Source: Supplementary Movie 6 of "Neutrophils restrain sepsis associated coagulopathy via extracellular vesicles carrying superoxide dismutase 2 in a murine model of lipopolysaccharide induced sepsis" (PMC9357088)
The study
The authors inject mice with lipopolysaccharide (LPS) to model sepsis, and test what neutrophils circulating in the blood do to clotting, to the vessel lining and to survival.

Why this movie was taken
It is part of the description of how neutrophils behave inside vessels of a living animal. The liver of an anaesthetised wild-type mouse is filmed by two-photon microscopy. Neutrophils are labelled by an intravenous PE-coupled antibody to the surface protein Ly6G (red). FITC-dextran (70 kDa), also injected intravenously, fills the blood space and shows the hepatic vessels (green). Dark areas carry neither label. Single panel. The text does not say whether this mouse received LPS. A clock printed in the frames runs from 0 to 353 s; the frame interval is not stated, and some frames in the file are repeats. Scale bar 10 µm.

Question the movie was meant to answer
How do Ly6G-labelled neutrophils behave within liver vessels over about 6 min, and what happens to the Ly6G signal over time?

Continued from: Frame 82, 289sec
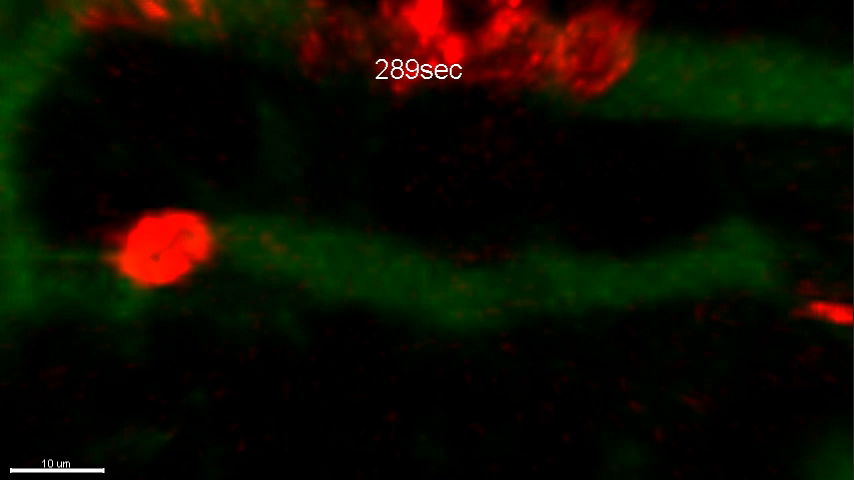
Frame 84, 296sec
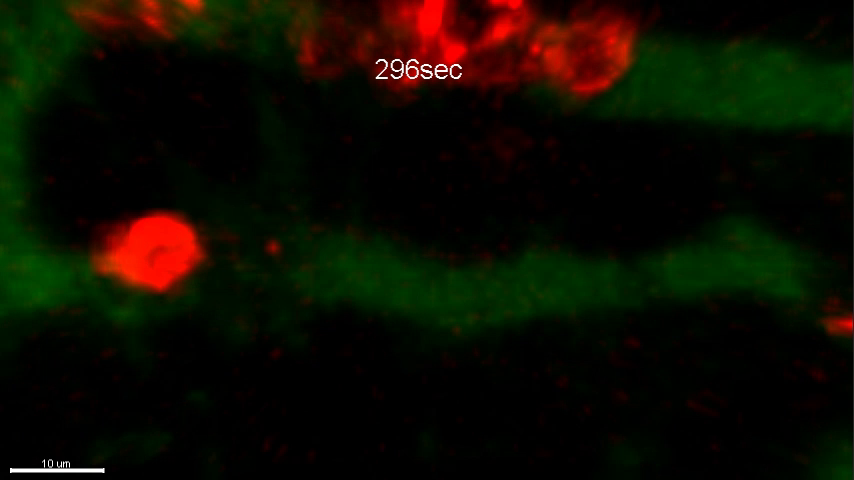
The newly arrived neutrophil keeps yielding backwards and becomes polarised the opposite way to the crawler. Its front withdraws another 1 µm, while a dimmer Ly6G lobe spreads about 2 µm from its rear where wisps were seen. As the 292 s image is a repeat, this is one scan step of about 9 s. The lobe may be a new protrusion or membrane still stuck to the wall; a tilted cell partly out of focus could look similar.

Dextran brightens behind the cell but nearly vanishes from about 10 µm of channel ahead, as unlabelled blood cells crowding there would cause; they may have pushed it back, or the lumen narrowed. The band farther along still moves about 13 µm toward the crawler, so blood in the channel as a whole has not reversed. A compact Ly6G spot stands out in the gap, about 7 µm from the cell. It lies within about 0.5 µm of the nearer deposit left by the crawler and seen since about 96 s, so it is probably that old deposit back in view rather than fresh shedding.

The crawler's Ly6G-rich rear has nearly left the field, advancing about 2 µm, with dextran following 3–4 µm. The neighbours stay lodged.

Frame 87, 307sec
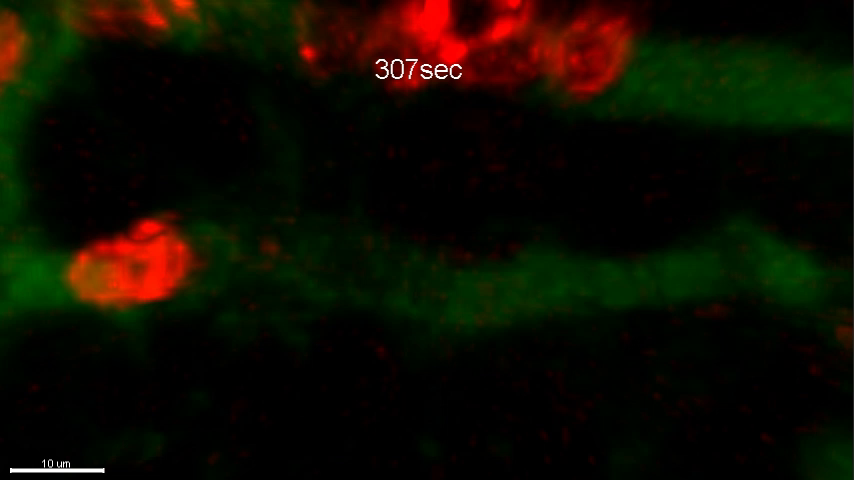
The neutrophil keeps shifting away from the crawler's path, led by its rear lobe. The lobe extends about 2.5–3 µm while the opposite end withdraws about 1 µm, so the cell lengthens to about 13 µm. As 299 and 303 s are repeats, this is one step of up to 11 s. The lobe now has a Ly6G rim around a dextran-overlapping interior, making it a real part of the cell, not just stuck wisps. It may be protruding actively or being squeezed, with the overlap coming from partial focus.

A bright Ly6G cap, separated by a dark cleft, remains against the wall where the old deposit lay: the deposit uncovered, or membrane pinched off.

Faint dextran returns just ahead of the cell, while the dim stretch lies farther along. This weakens the idea of a lodged blood cell pushing it back; passing unlabelled cells fit better. The Ly6G spot there stays put but blurs.

Another neutrophil appears in the connecting vessel. Only a dim trace of the crawler remains, and the neighbours stay lodged.

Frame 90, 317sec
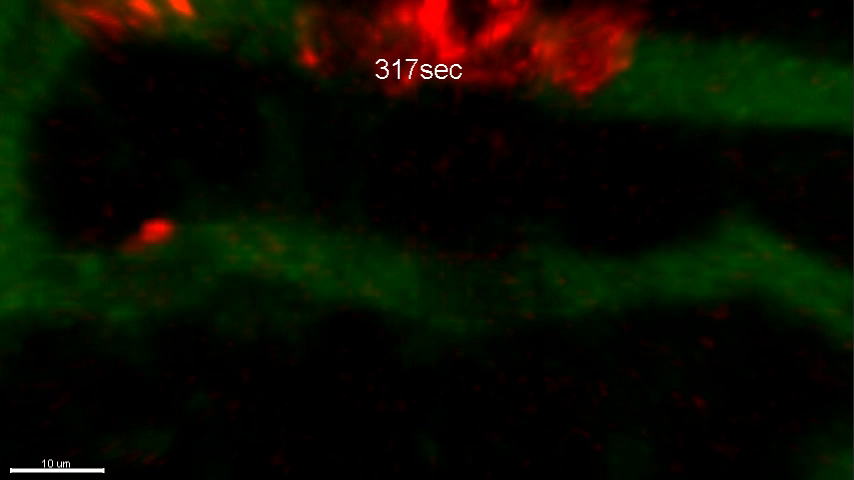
The neutrophil has let go of the sinusoid and left a piece of Ly6G-labelled membrane on the wall. As 310 and 314 s are repeats, it cleared its roughly 13 µm footprint within 10 s, too fast for ordinary crawling, so flow probably carried it off once its adhesions failed. The dextran-poor stretch ahead moves on 10–19 µm, away from the connecting vessel; a cell carried with it would still be in view. With the preceding backward shift, this favours departure into the connecting vessel, but the exit was not captured and movement out of the plane remains possible. Dextran refills its place, making a slight focus shift alone an unlikely explanation.

The Ly6G cap stays within about 0.5 µm of its position against the wall, showing that it was separate from the departed body or broke free as the cell left. A dim tail points the way the cell had been shifting, as membrane stretched during detachment would. The old deposit may have survived a second contact, perhaps with membrane added.

With the crawler also gone, dextran now fills the channel right to the field edge, so neither cell plugs the visible stretch. The Ly6G spot farther along fades almost to background. The neutrophil in the connecting vessel is also gone, while the packed neighbours stay lodged.

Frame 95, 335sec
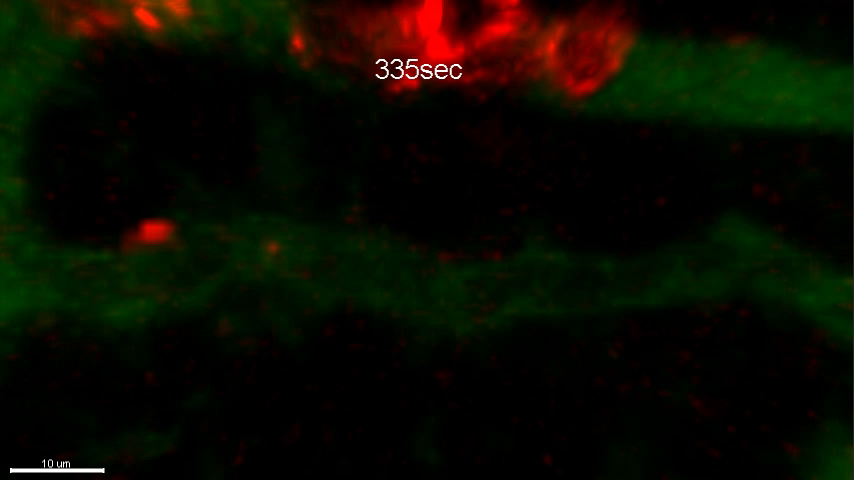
Blood flow has returned through the sinusoid, and the Ly6G-labelled membrane left behind stays on its wall. While the crawler filled the channel, the plasma behind it was smooth and nearly free of dark cells. Once it has gone, dextran in the same stretch falls to about half and becomes roughly twice as uneven, with dark flecks and streaks along the lumen. Unlabelled blood cells, probably mostly red cells, are therefore passing again, as expected when a cellular plug leaves. Dextran beyond the packed neutrophils next door stays bright and smooth, so a general focus change or dextran loss does not explain this, and that stretch probably remains poorly perfused.

The bright cap remains within about 0.5 µm of its place some 18 s after the neutrophil was first seen to be gone, so it no longer needs a cell to hold it there and is probably stuck to the endothelium. Its dim tail shortens only slightly, through recoil of stretched membrane or a tilt in focus.

A small Ly6G spot becomes visible again about 12–13 µm from the cap, diffuse at 324 s and compact by 335 s. It sits where the crawler's nearer deposit has lain since about 96 s, so that deposit was probably out of focus or masked and has withstood the returning flow. The packed neighbours remain lodged, the outermost with a clearer membrane ring.

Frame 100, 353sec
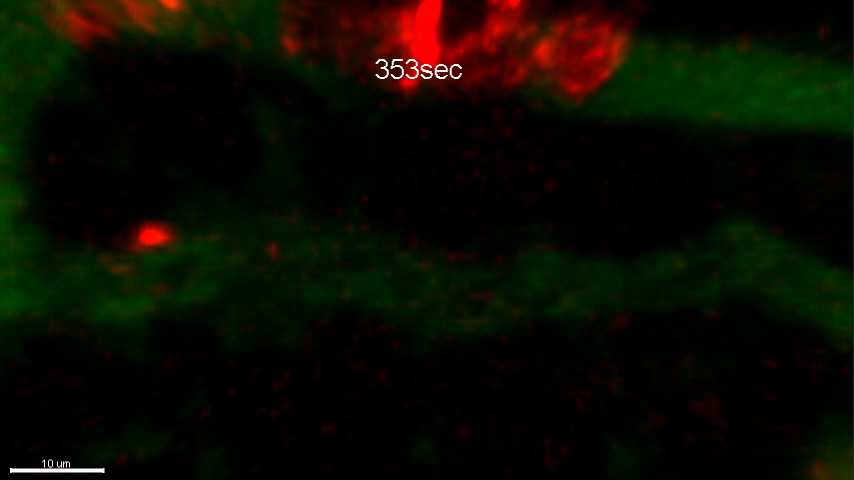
The membrane left on the sinusoid wall rounds up and holds, about 36 s after its neutrophil was first seen to be gone. New images came only at 346 and 353 s. Across them the Ly6G cap loses its dim tail and becomes a compact body about 3–4 µm wide with a brighter core, moving less than 0.5 µm. A detached membrane sheet with no cell pulling on it would probably recoil this way, though a focus change could also sharpen it. The crawler's nearer deposit, farther along, stays in place but dims. Faint specks near the cap are no stronger than those over unlabelled tissue, so they do not show fragmentation.

Dextran stays patchy along the whole lumen, as passing unlabelled blood cells would make it, so both deposits remain attached in a perfused vessel. The packed neighbours remain lodged, shifting by at most 1 µm.

Overall, neutrophils here crawl, stop briefly or stay packed, and can block a sinusoid while they occupy it. Some Ly6G-labelled membrane probably separates and remains on the wall, consistent with vesicle release by neutrophils in other liver imaging (PMC10897202). Whether LPS or antibody cross-linking promoted this, and whether the deposits affect clotting, cannot be judged from this movie.

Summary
Neutrophils in these liver sinusoids nearly fill the lumen, so moving or stopping depends on deformation, adhesion and flow. From 0 s, one neutrophil crawls with its dim body leading and its Ly6G concentrated in a trailing tail. By 89 s the tail has broken into beads, some staying near the wall. The bright rear cluster follows the cell, covering about 25 µm by 146 s and a similar distance again by 260 s (roughly 10–13 µm/min), as expected for a contracting uropod. It has nearly left the field by 296 s.

The crawler acts as a moving plug. Plasma behind it stays smooth and nearly free of dark cells until about 250 s; then unlabelled bodies begin to drift toward it, at about 1 µm/s from 267 to 307 s. After it leaves, dextran in the channel falls to about half and turns patchy (324–353 s), as returning blood cells would make it. The plasma beside the neutrophils packed in the neighbouring vessel stays smooth throughout.

A second neutrophil appears at 96–107 s and is gone by 118 s. Another arrives at 250 s, slides forward by 267 s, shifts back from 289 to 307 s and is gone by 317 s, too quickly for crawling, so flow probably removed it, most likely into the connecting vessel. A Ly6G-labelled remnant stays on the wall and is compact by 353 s.

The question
The movie answers this partly. It clearly shows different behaviours: slow crawling (0–296 s), brief holding (107 s; 250–307 s) and prolonged lodging next door. Ly6G is uneven and changes: it concentrates at the crawler's rear, breaks into beads (50–89 s), and remains as wall-attached fragments. One small deposit left by the crawler returns to the same place, within about 0.5 µm, from about 96 to 353 s; a larger one remains after a later neutrophil leaves (317–353 s). This supports release of neutrophil membrane, probably as trails or large extracellular vesicles. In other liver imaging, crawling neutrophils released Ly6G-positive vesicles, and most vesicles stayed on the endothelium (PMC10897202). It is not proof here, because antibody could redistribute or detach, one optical plane can hide connections, and repeated frames (a new scan only about every 9 s) obscure the moment of separation. LPS dependence and effects on clotting cannot be judged, since treatment is unstated and no clotting marker is shown; in other work neutrophil migrasomes carry coagulation factors (PMC11251984).

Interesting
1. One wall site recurs: it carries Ly6G beads at 0 s, neutrophils stop there around 107 and 250–307 s, and a remnant remains at 353 s. Deposits or local adhesion molecules may catch cells. Confidence is low, because narrowing or the nearby junction could do the same. Map arrests against deposits, and block integrins.

2. The crawler's Ly6G gathers at its rear, whereas some lodged neighbours show it around their circumference. Migration may sweep the protein backwards before membrane is lost. Confidence is moderate for the pattern and low for the cause, since antibody cross-linking could contribute. Compare Fab fragments with a genetic membrane reporter, and inhibit myosin II.

3. The held neutrophil shifts backwards at 289–307 s while an unlabelled body ahead in the same sinusoid drifts the other way, about 10–13 µm per scan. Reversed flow is therefore unlikely in that channel; the cell may recoil, protrude rearward or be crowded by blood cells. Confidence is high for the shift and low for its cause, because flow at the junction is not resolved. Track labelled red cells with fast volumetric imaging, alongside an actin reporter.

